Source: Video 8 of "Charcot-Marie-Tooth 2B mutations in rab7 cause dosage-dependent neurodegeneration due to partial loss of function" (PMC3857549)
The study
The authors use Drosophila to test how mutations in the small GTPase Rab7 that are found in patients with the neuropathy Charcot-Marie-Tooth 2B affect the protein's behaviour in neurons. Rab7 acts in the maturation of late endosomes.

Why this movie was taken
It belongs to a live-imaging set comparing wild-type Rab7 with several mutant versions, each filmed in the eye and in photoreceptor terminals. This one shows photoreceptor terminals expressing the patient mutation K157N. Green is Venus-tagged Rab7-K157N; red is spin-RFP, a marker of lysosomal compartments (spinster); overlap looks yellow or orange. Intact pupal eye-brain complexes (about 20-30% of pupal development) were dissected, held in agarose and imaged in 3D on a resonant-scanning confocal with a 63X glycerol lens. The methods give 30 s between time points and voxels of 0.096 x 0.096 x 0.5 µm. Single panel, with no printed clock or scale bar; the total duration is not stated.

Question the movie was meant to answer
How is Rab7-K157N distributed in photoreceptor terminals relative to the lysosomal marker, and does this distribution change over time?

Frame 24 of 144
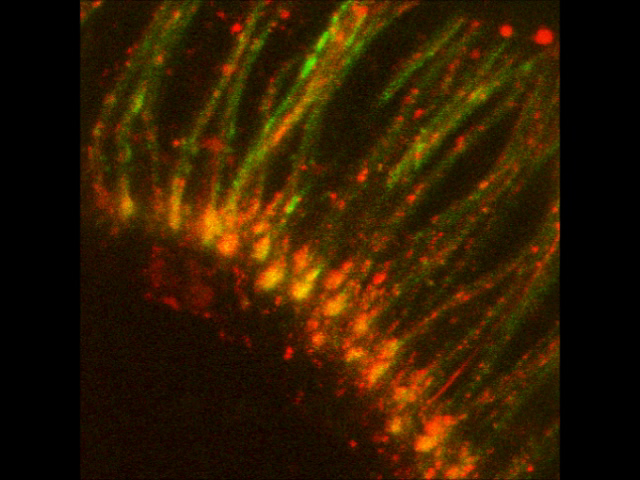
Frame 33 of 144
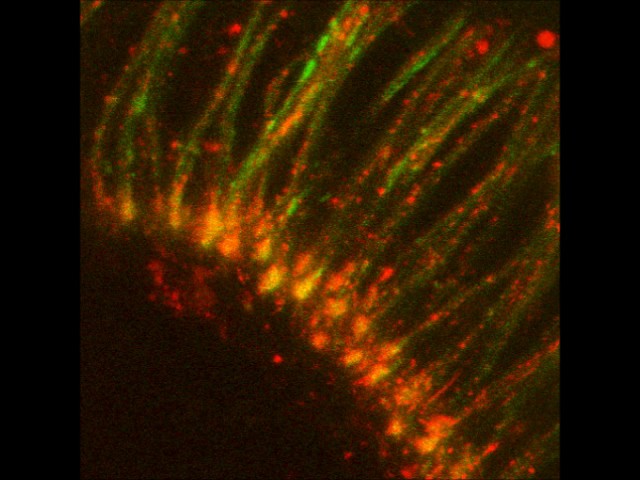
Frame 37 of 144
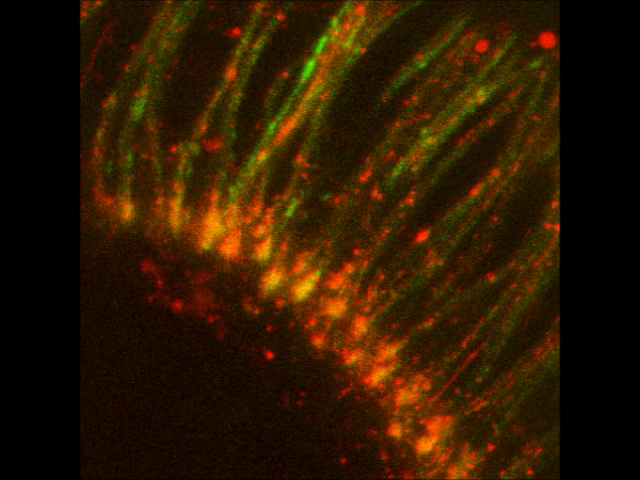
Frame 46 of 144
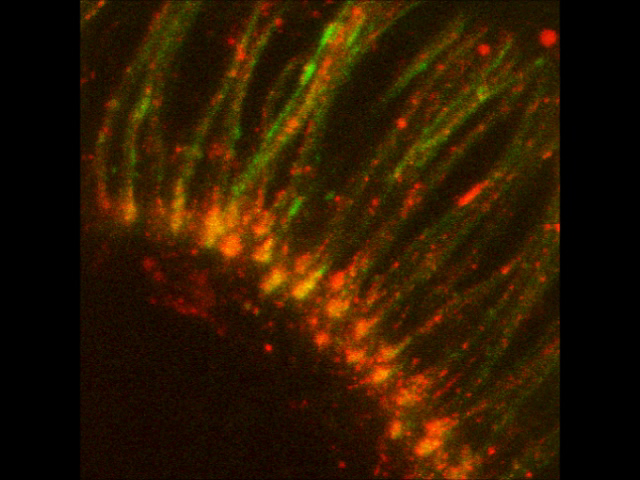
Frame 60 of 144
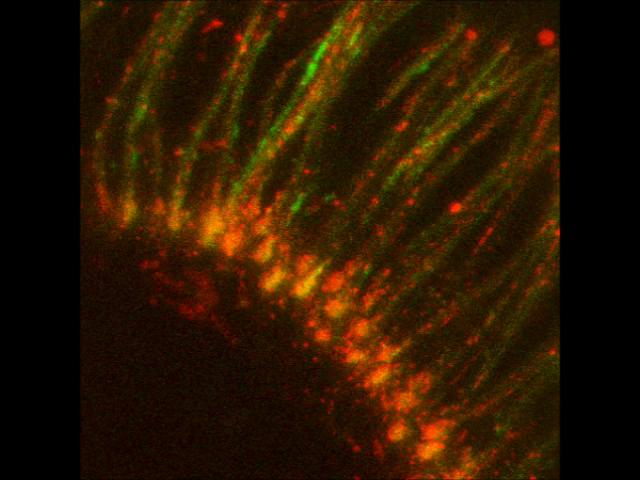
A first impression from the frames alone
A mobile Rab7-K157N patch approaches an anchored patch, retreats, then joins it. Seen: the upper Venus-rich patch moves toward the terminals, pauses near the lower patch (frames 24-41), backs off toward the eye (46-49), then returns and forms one elongated body with it (53-60). Both carry little spin-RFP. Inference: this resembles repeated approach and docking or fusion of Rab7 compartments that lack the lysosomal marker. A travelling axon swelling, or overlap of patches in neighbouring axons, would look similar. The background mentions no mobile pool poor in the lysosomal marker.

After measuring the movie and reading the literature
Two Rab7-rich axon patches meet and join
In one bundle of developing fly eye axons, a patch about two microns long and rich in mutant Rab7 crept toward a second patch, slipped back and then joined it (one event), and the movie cannot tell whether these are sliding axon swellings, protein accumulations or true membrane compartments.

In the brightest axon bundle of this movie, two elongated bodies rich in Venus-Rab7-K157N lie in line. One event was seen: one bundle, one movie. The tests that would name its cause - single-axon or membrane label, separate z planes, content mixing, EM - cannot be run here, and my automatic search for similar joins missed even this known case, so its frequency and its specificity to K157N are untested.

The first reader's description holds, with corrections. The 144 frames contain 33 distinct time points, so the event spans ten, about 4.5 minutes at 30 s. On a straightened, drift-corrected axon the upper body advances about 2.8 um, slips back about 1.5 um, and joins the lower one at time point 13. The gap runs 42, 21, 40 px, then a bridge forms. Other patches shift 3-5 px eyeward at the same time, so the retreat is partly tissue movement, but the lower body moves the other way. The joined body shortens from 44 to about 20-25 px; green at the lower site rises by more than half while the upper site empties, though the total is not conserved. A small trailing body is picked up during the retreat, and a small piece later appears on the terminal side. The lower body creeps about 1.5 um, so 'anchored' is too strong. Red is low relative to green but not absent.

What the bodies are is not settled. At about 2.5 x 0.8 um they are unlike the round 0.5 um compartments the authors score. Similar-sized patches were measured with wild-type Rab7 (one) and T22N (three), which is reported not to mark compartments in cell bodies. The paper reports K157N accumulations lacking endosomal markers. I therefore favour swellings or protein accumulations that slide and coalesce (55%), over compartment fusion (20%) and overlap of neighbouring axons (20%). Against my reading: T22N patches are dim and two of three are much redder, and Figure 2G shows bright bouton bodies in K157N but none in T22N, which argues against simple cytoplasmic swelling.

Static marker-poor accumulations are in the source paper; moving and joining patches were not found in the passages and Figures 2, 3, 5 and 8. Mobile mutant Rab7 vesicles in axons and dynamic varicosities are known. What is left as new is a single, real, unexplained joining of two patches.

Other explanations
1. Docking or fusion of Rab7 compartments poor in the lysosomal marker (about 20%). For: lasting union, green gain at the lower site, shortening to one body, low local red excess, discrete K157N bodies in Figures 2G and 5H. Against: size and elongated shape, no ring seen, K157N scores near T22N for compartments (Figures 2J, 8A), similar-sized WT and T22N patches. Content mixing untested.
2. Overlap of patches in neighbouring axons or z planes (about 20%). For: thick bundle, no z in the movie, lateral offset about 1-2 px at T10-T12; overlap also adds intensity and cannot be excluded. Against: the upper patch never reappears over the remaining ~20 time points (~10 min), and the body shortens.
3. Drift, focus or encoding artefact (under 5%). Shared shift is 3-5 px, and the two patches move oppositely in the retreat. 
4. Identity swap during the retreat (old patch absorbed, a new one arriving). Not supported: the lower integral fell from 1,779 to 1,586 between T10 and T11; at 30 s sampling it is not excluded.

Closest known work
Nearest opened: PMC3857549 (source; passages and figures). Same reporter and mutant, marker-negative accumulations in boutons, but static. 
PMC4721196 (opened, passages): GFP-Rab7 CMT2B vesicles move both ways in zebrafish axons (66-83% net retrograde) with altered speeds. Same: mobile mutant Rab7 in axons. Differs: vesicle tracking; no joining of micron-long patches in the passages read. 
PMC7886671 (opened, passages): axonal varicosities form within seconds and reverse over more than 20 min under mechanical stress. Same kind of dynamic swelling; no sliding and joining in the passages read. 
PMC3823856 and PMC5450320: search hits, not opened. 
Left as new: one observed approach-retreat-join of two micron-long K157N-rich patches in a fly photoreceptor axon bundle. Nine searches of titles and abstracts were used, so absence from print is weak evidence.

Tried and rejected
First kymograph path hit the corridor edge; replaced by a drift-corrected, re-centred one. Identity swap tested on integrals, not supported. Shared motion tested with other patches: explains part of the retreat. Red-green correlation along the axon is variable (0.06-0.70) against 0.81-0.84 at terminals, so 'red-free' is not supported. Automatic count of joins in five movies: failed its positive control, not used; candidates were K157N 2-3, WT 2-6, Q67L 1-4, V162M 0, T22N 0 depending on threshold, none reviewed. V162M patch tracking unreliable with about 48 px drift.

